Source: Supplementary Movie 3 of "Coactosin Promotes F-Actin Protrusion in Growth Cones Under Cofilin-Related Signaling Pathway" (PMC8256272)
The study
The authors ask what coactosin, an actin-filament-binding protein of the ADF-H family (which also includes cofilin), does in growth cones and growing axons. They use chick embryos, cultured oculomotor neurons and the neuronal cell line NG108-15.

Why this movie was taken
It is the coactosin-overexpression condition, to be compared with a separate control movie of cells expressing EGFP alone. A living NG108-15 cell, induced to form growth cones by serum starvation, co-expresses EGFP-coactosin and mCherry-actin. The single panel is greyscale; the caption gives white for the label, and it appears to show the mCherry-actin signal, so brighter means more actin. The large flattened growth cone has lamellipodia and filopodia containing actin bundles. Imaging is by structured illumination microscopy (63x oil lens). The methods give 70 frames in 700 s, so about 10 s per frame. No clock or scale bar is visible in the first and last frames. The authors tracked a leading-edge point, but no track is visible in those two frames.

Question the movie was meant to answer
How do the lamellipodial area and the position of the growth cone change over time when coactosin is overexpressed?

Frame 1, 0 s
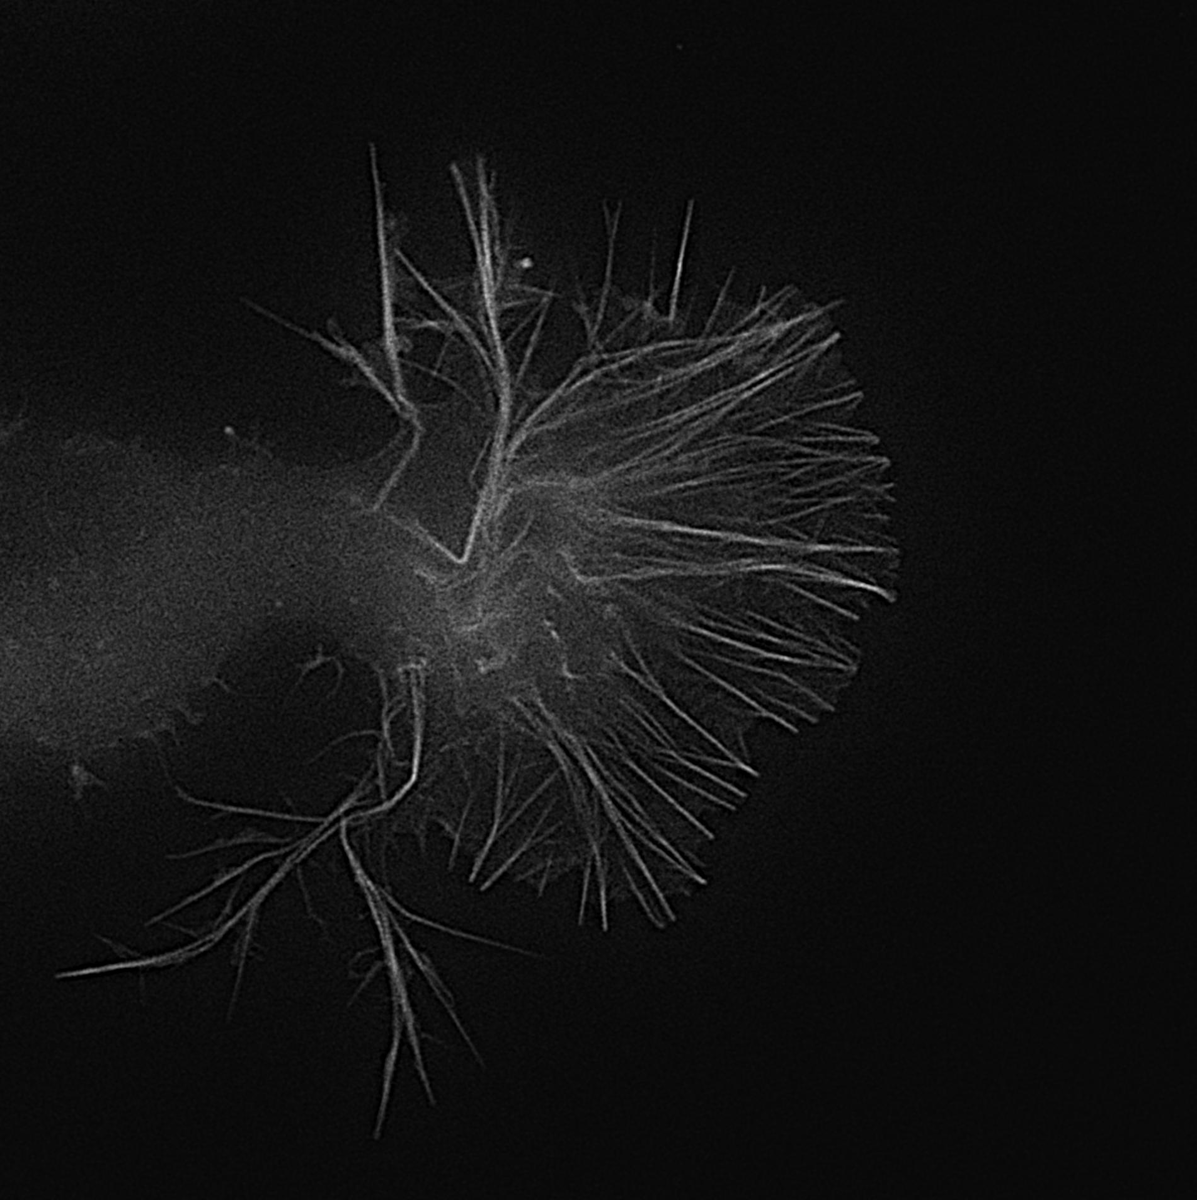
This NG108-15 cell has built a broad, fan-shaped growth cone, the motile tip that steers a neurite. In growth cones generally, actin polymerises at the leading edge, where a branched meshwork pushes lamellipodial veils forward and parallel bundles support filopodia. Myosin II and membrane back-pressure drive this actin rearward, and filaments are severed and recycled near the central domain. The edge advances when assembly outpaces retrograde flow, especially where adhesions couple the flow to the substrate.

Here the front is spread: mCherry-actin bundles radiate through a dim, continuous veil and mostly end at its margin or just beyond, so the lamellipodium nearly fills the gaps between them. Toward the central domain the bundles fade into a diffuse zone with short, bent fragments, probably older actin being buckled and dismantled. The flanks differ: long, branching bundles carry little veil between them, and some kink sharply at their bases, suggesting compression or pulling. The hazy signal behind is probably the thicker neurite or cell body.

In other work, human coactosin-like protein binds filaments and interferes with their capping (PMC4161475), and it shields filaments from cofilin (PMC3890291). Excess coactosin might therefore prolong edge assembly, slow disassembly, or both. The movie tests whether this veil expands and the growth cone advances; one frame shows neither, and any coactosin effect needs the EGFP control.

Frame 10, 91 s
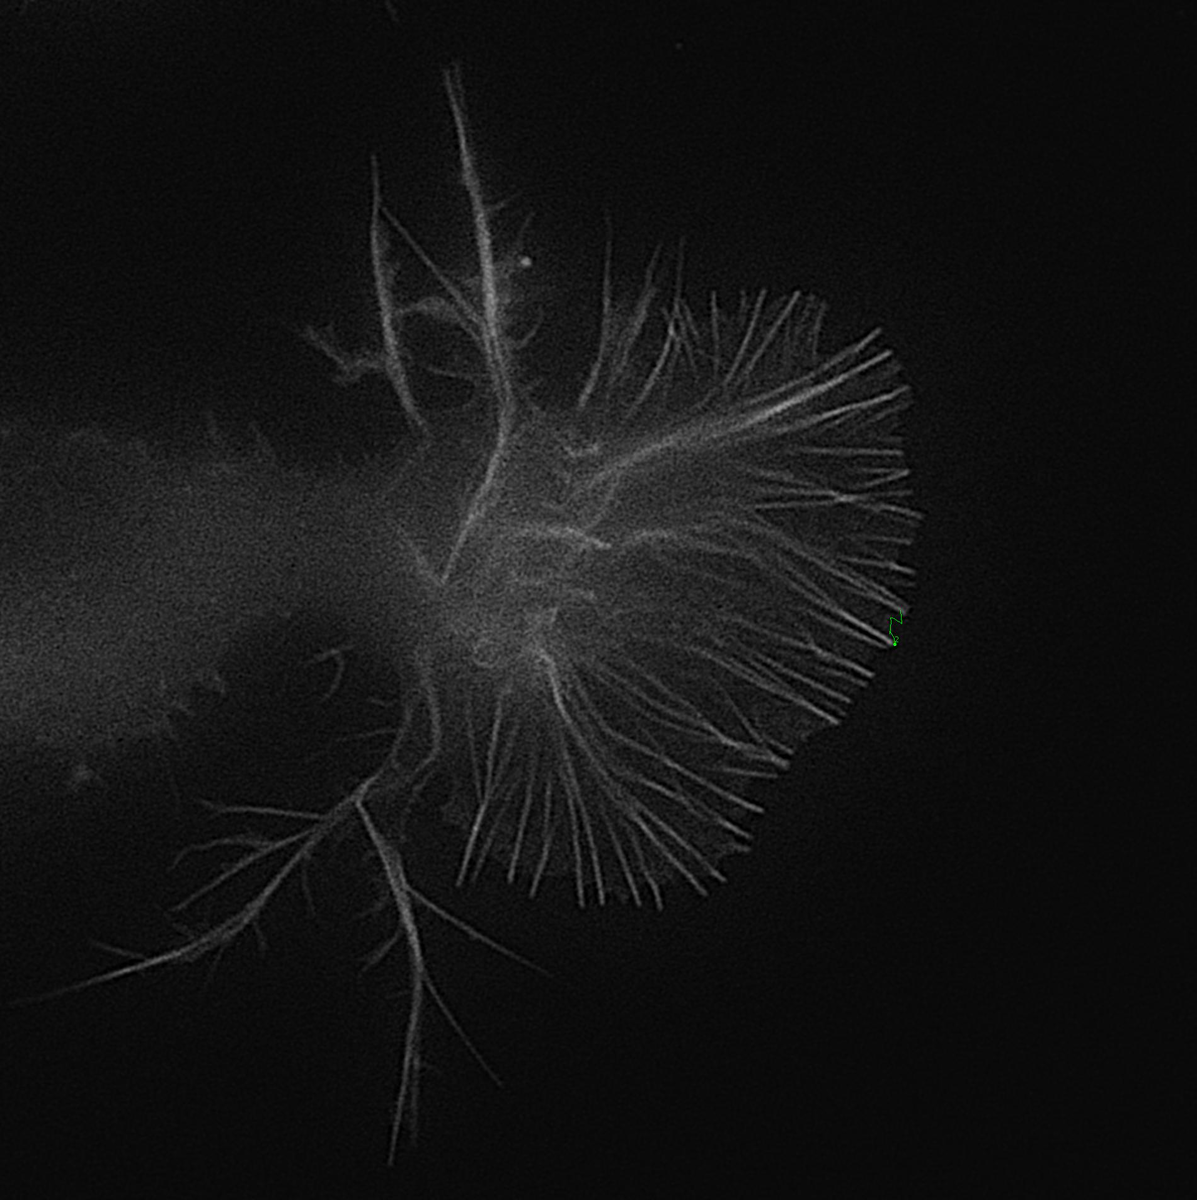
The growth cone widens its front while its actin bundles are reorganised much faster than the edge moves. The margin advances by about 1.5-2 µm, roughly a tenth of the fan's radius, across the distal front and round to its lower side, and the fan gains about a tenth in area. At the shoulder beside the upper flank, a row of short bundles with veil between them emerges by 81-91 s. Only the lowest bundle tips draw back, by about 1 µm, so assembly exceeds retraction around most of the front. The authors' tracked tip nevertheless shifts about 2 µm sideways along the margin, so edge points can slide laterally as well as advance.

Behind the edge, several thin bundles zip into one thick bundle, probably through crosslinking and lateral drift. Others bend into hooks near the central domain, and by 61-91 s some are left as short, separate pieces. This fits rearward flow buckling and severing old actin, although flow itself is not measured here. Some flank bundles also lengthen, notably one formed as two prongs merge. None of this can yet be assigned to coactosin.

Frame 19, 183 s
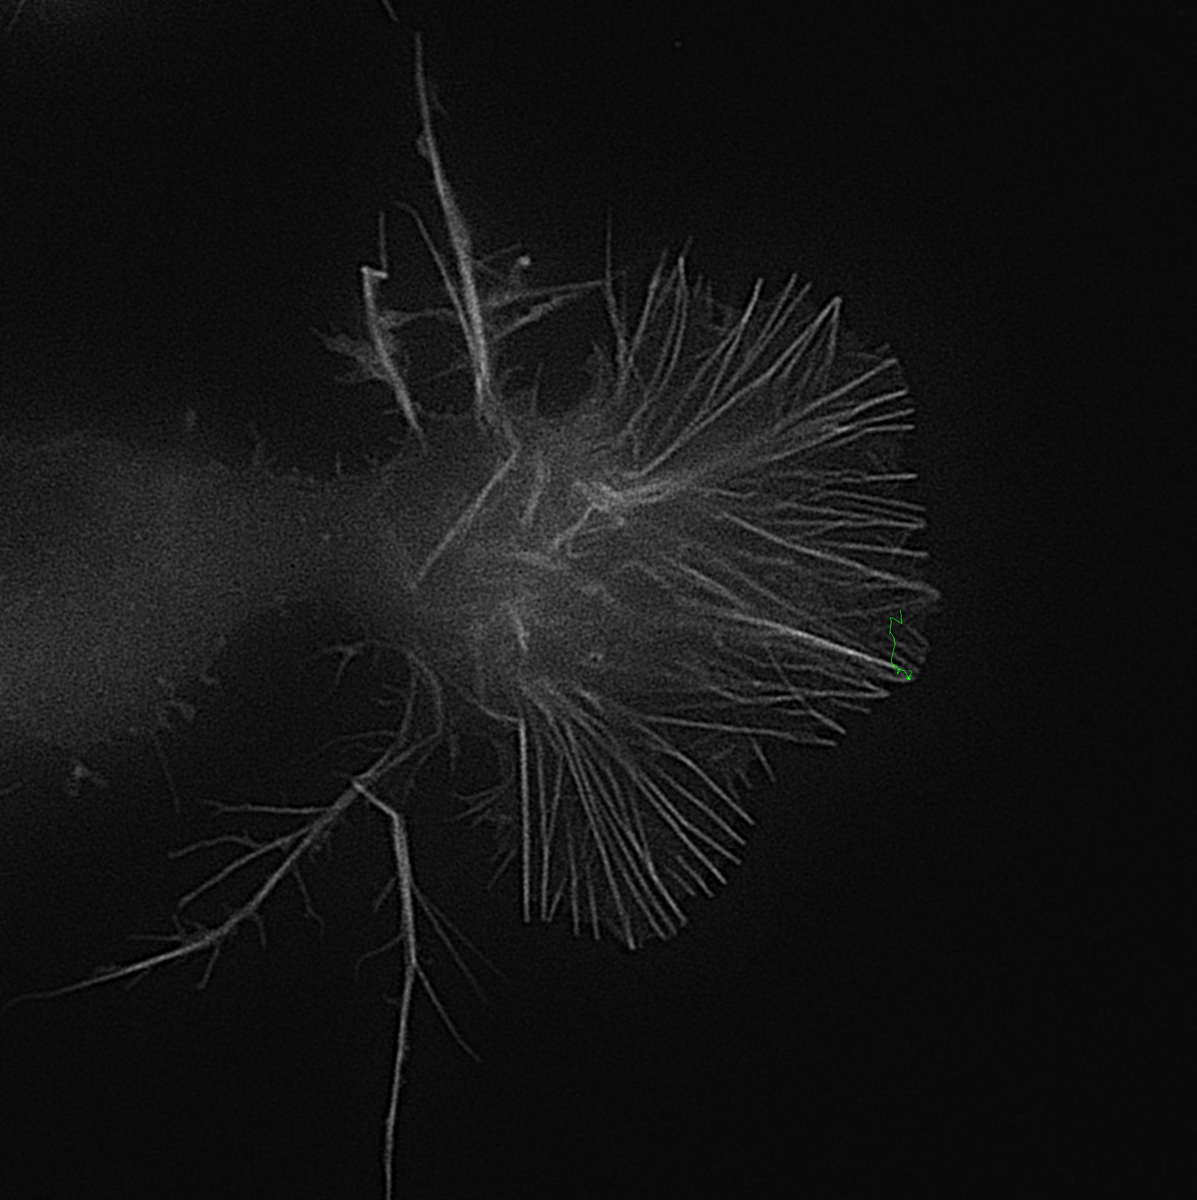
The growth cone keeps advancing at about the same slow rate but does so unevenly, extending some sectors and giving up others. The middle and lower parts of the distal front gain a further 1-2 µm, while the upper part nearly stalls. The lowest margin, whose tips had drawn back, now pushes outward, while its side nearest the lower flank withdraws, leaving ragged actin remnants. A shallow cleft opens between this lobe and the distal front as their bundles fan apart. The tracked tip again slides mainly along the margin, so its path underestimates local area changes.

The upper shoulder matures: its short bundles become long ribs reaching far inward, and several pairs converge at their tips, probably by lateral drift and crosslinking. Meanwhile the thick bundle's inner end crumples into a compact knot by 162-183 s, and neighbouring filaments fold into loops and fragments. This strengthens the case for rearward compression, probably with myosin contraction and severing. Sharper focus late on may exaggerate bundle brightness.

On the upper flank, one prong folds sharply near its tip while a sideways protrusion extends from its neighbour.

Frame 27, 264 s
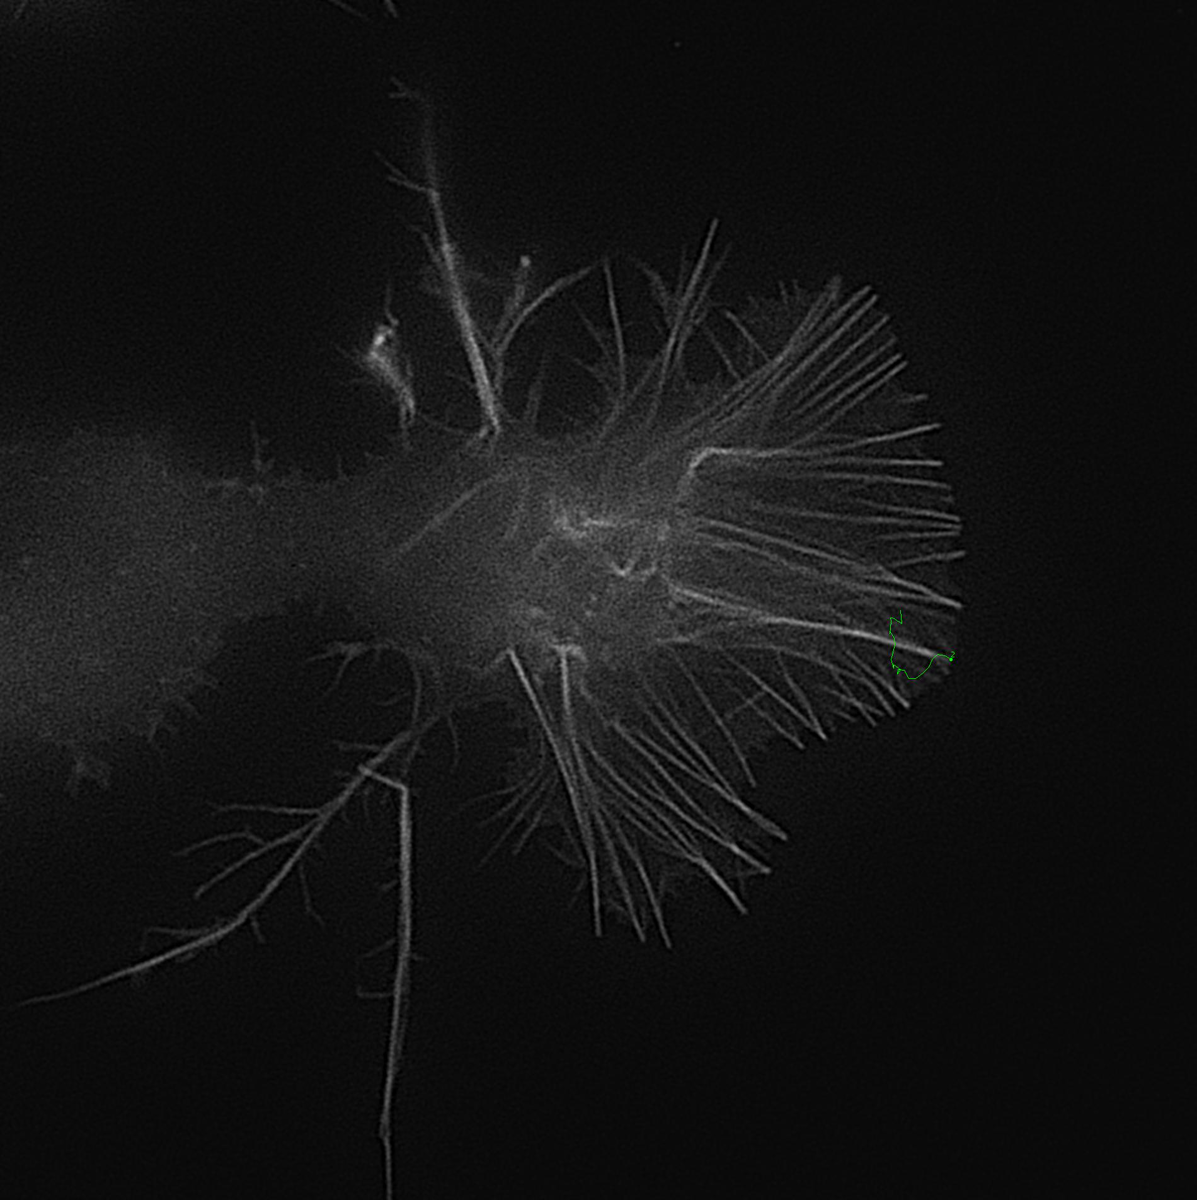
The growth cone now advances across the whole distal front, by roughly 1-2 µm, while its actin array is cut back from the rear. Bundle tips across the front move outward together, and the tracked tip, which had mostly slid along the margin, turns outward after about 193 s, so assembly exceeds retraction here. The upper shoulder also pushes out, with one bundle reaching beyond its veil. The lower lobe shifts toward the front but shrinks slightly: its rear side withdraws faster than its distal side extends, costing it roughly a tenth of its area.

Behind the edge, the thick bundle separates from its crumpled knot between 233 and 254 s, leaving a sharply bent inner end. Loops form nearby, and the bundles' inner ends now lie farther forward. Probably compression and bending promote severing, by cofilin or myosin, moving the disassembly zone forward.

On the upper flank, the folded prong collapses into a compact actin clump and its neighbour's tip fades, perhaps partly by lifting out of focus. The lower flank loses side branches. Resources may be shifting forward, but neither that nor coactosin's role is shown.

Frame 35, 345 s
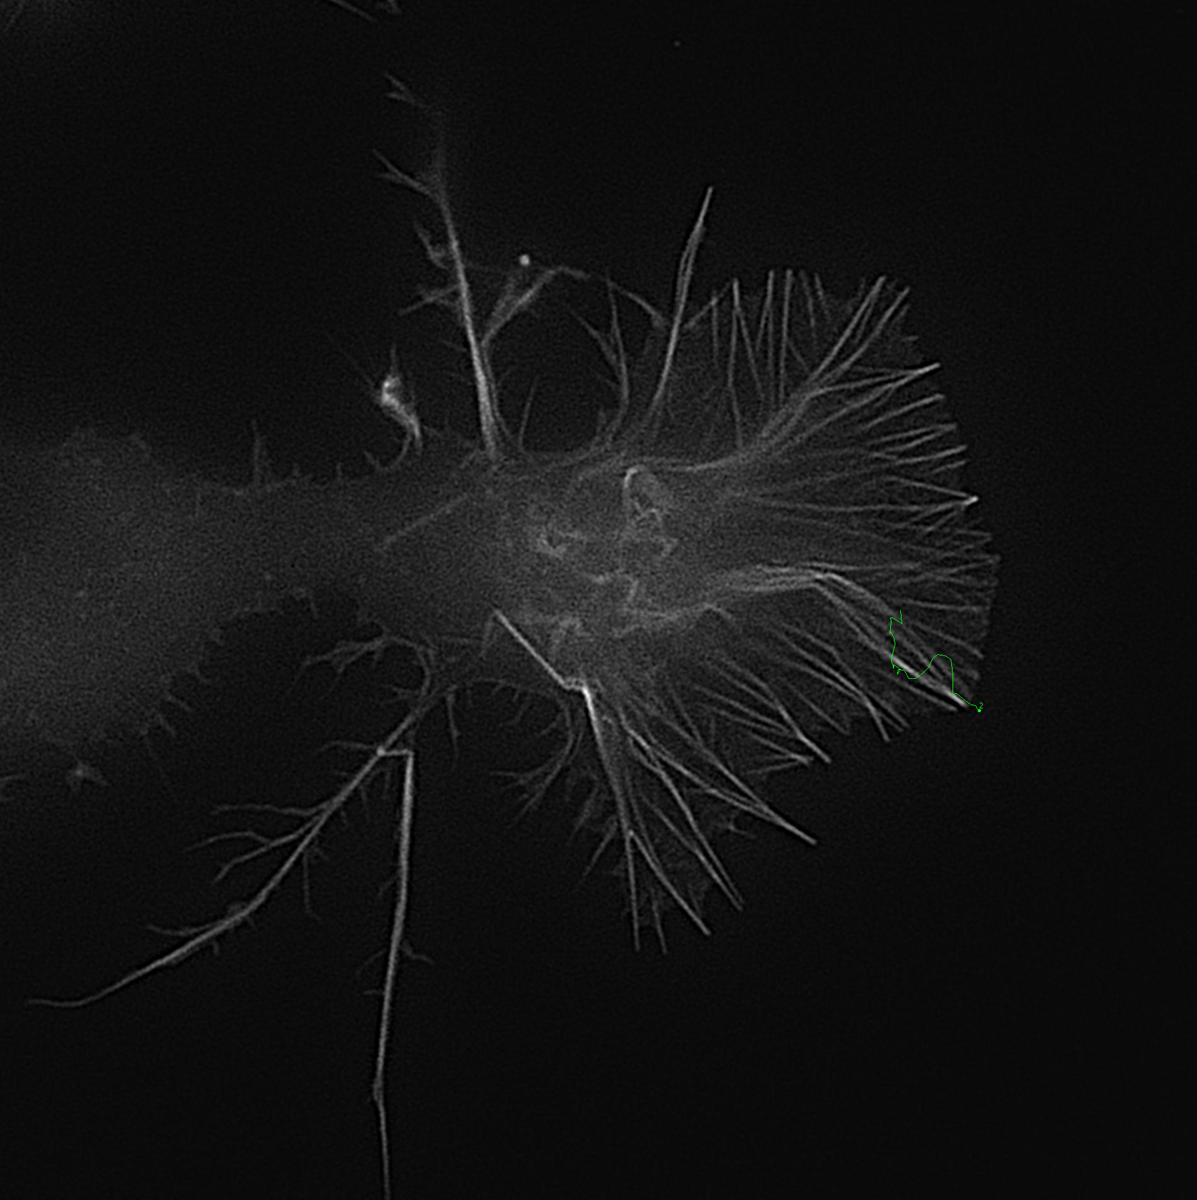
The growth cone spreads its upper lamellipodium while older actin moves inward. The distal margin keeps advancing, by about 1-2 µm, and the upper shoulder spreads toward the flank, where new short ribs now stand in an expanded veil. The tracked tip moves outward and along the margin. The lower lobe again extends a little on its distal side, but its rear side withdraws by several times as much, so the lobe shrinks and total area hardly changes.

Behind this edge, the hooked inner end of the upper bundle travels steadily toward the central domain, about 4 µm at roughly 3 µm per minute, while its shaft fades away from the front. Opposite motions of margin and hook give the clearest evidence so far of retrograde transport, though contraction could contribute. The zone where such pieces collect still lies farther forward than before, so single fragments flow inward while the site of dismantling follows the front.

Two lower bundles draw together, then one kinks sharply by 335-345 s as its inner end shifts inward. The bundle behind the tracked tip also bends mid-shaft, and the upper ribs sweep into a shared curve. Probably myosin pull and adhesion resistance load these bundles unevenly. Net protrusion suggests that edge assembly still outpaces this flow, but coactosin's contribution remains unresolved.

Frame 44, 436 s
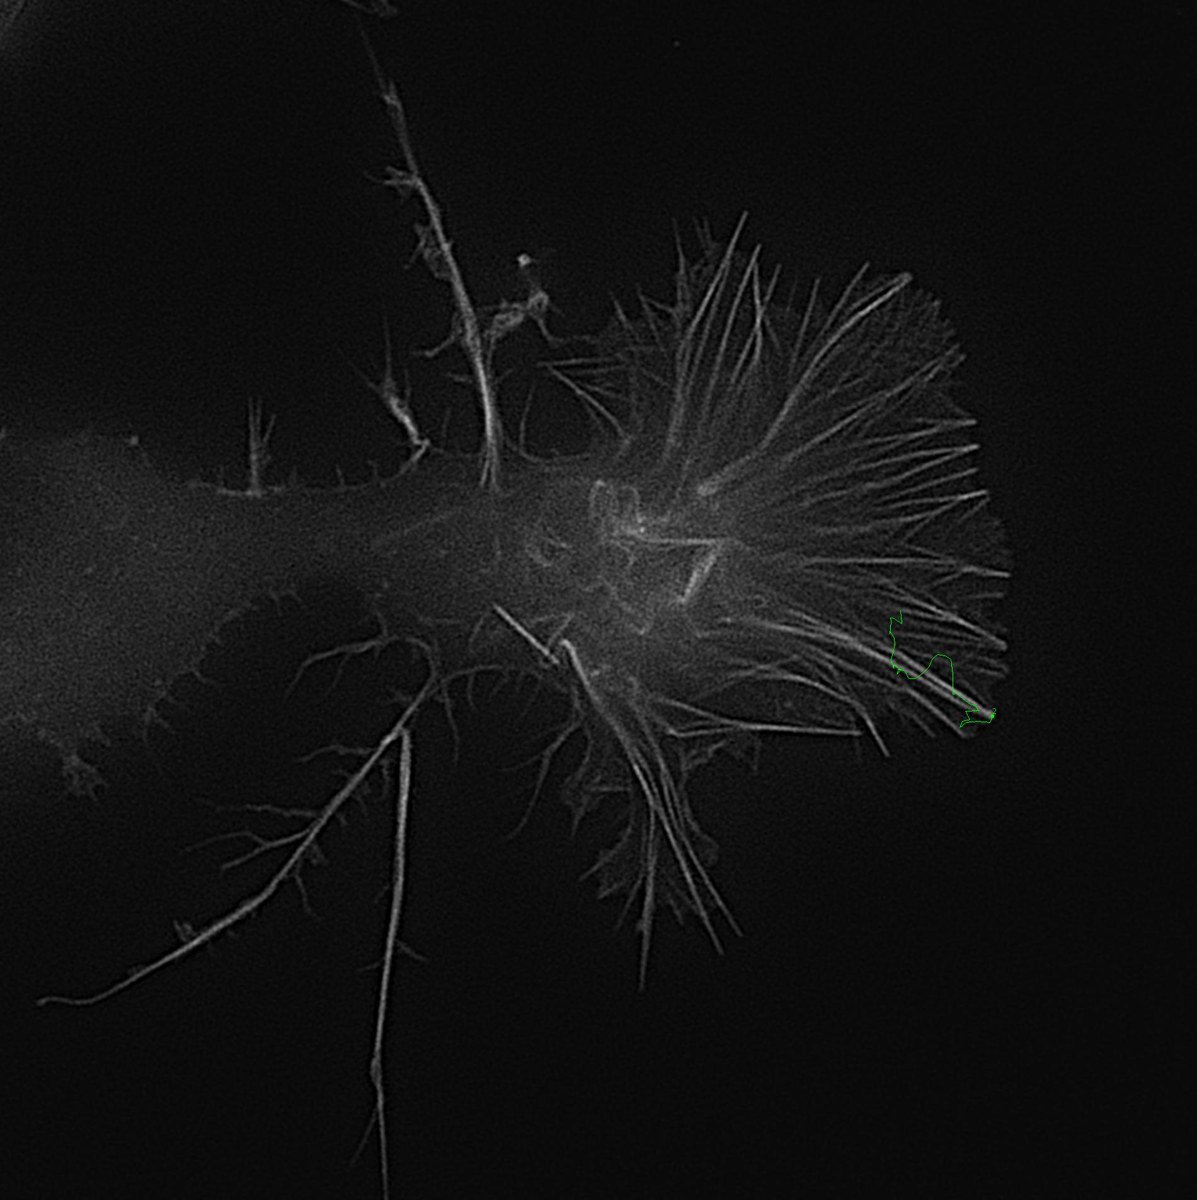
The growth cone breaks its bent actin bundles where they are most sharply curved, while its front slows and the middle of the margin almost stalls between about 365 and 426 s. The kink behind the tracked tip moves toward the central domain at 4-5 µm per minute and tightens through 386 s. By 406 s the inner arm is a short rod, no longer clearly joined to the straight outer shaft. From about 396 s a second straight rod appears, running from the apex of that kink to the knotted end of the upper bundle; it is probably actin drawn taut between two contracting sites. The upper bundle folds into a deep loop, then ends bluntly by 406-426 s. Inward travel, bending, then separation supports retrograde flow and compression followed by severing. Cofilin, myosin or mechanical breakage could do this. In the companion two-colour movie of this same growth cone, coactosin lines the kinked bundle and both rods, so its presence does not prevent breakage.

The upper shoulder spreads veil and new ribs toward the flank, probably by fresh branched assembly, as the actin strand linking it to the flank disappears. The lower lobe keeps losing area: its veil becomes ragged, its bundles gather into a narrow sheaf, and the cleft beside it widens. Lamellipodial gain is therefore strongly regional, and the tracked tip, which wavers with only slight net advance, misses most of it.

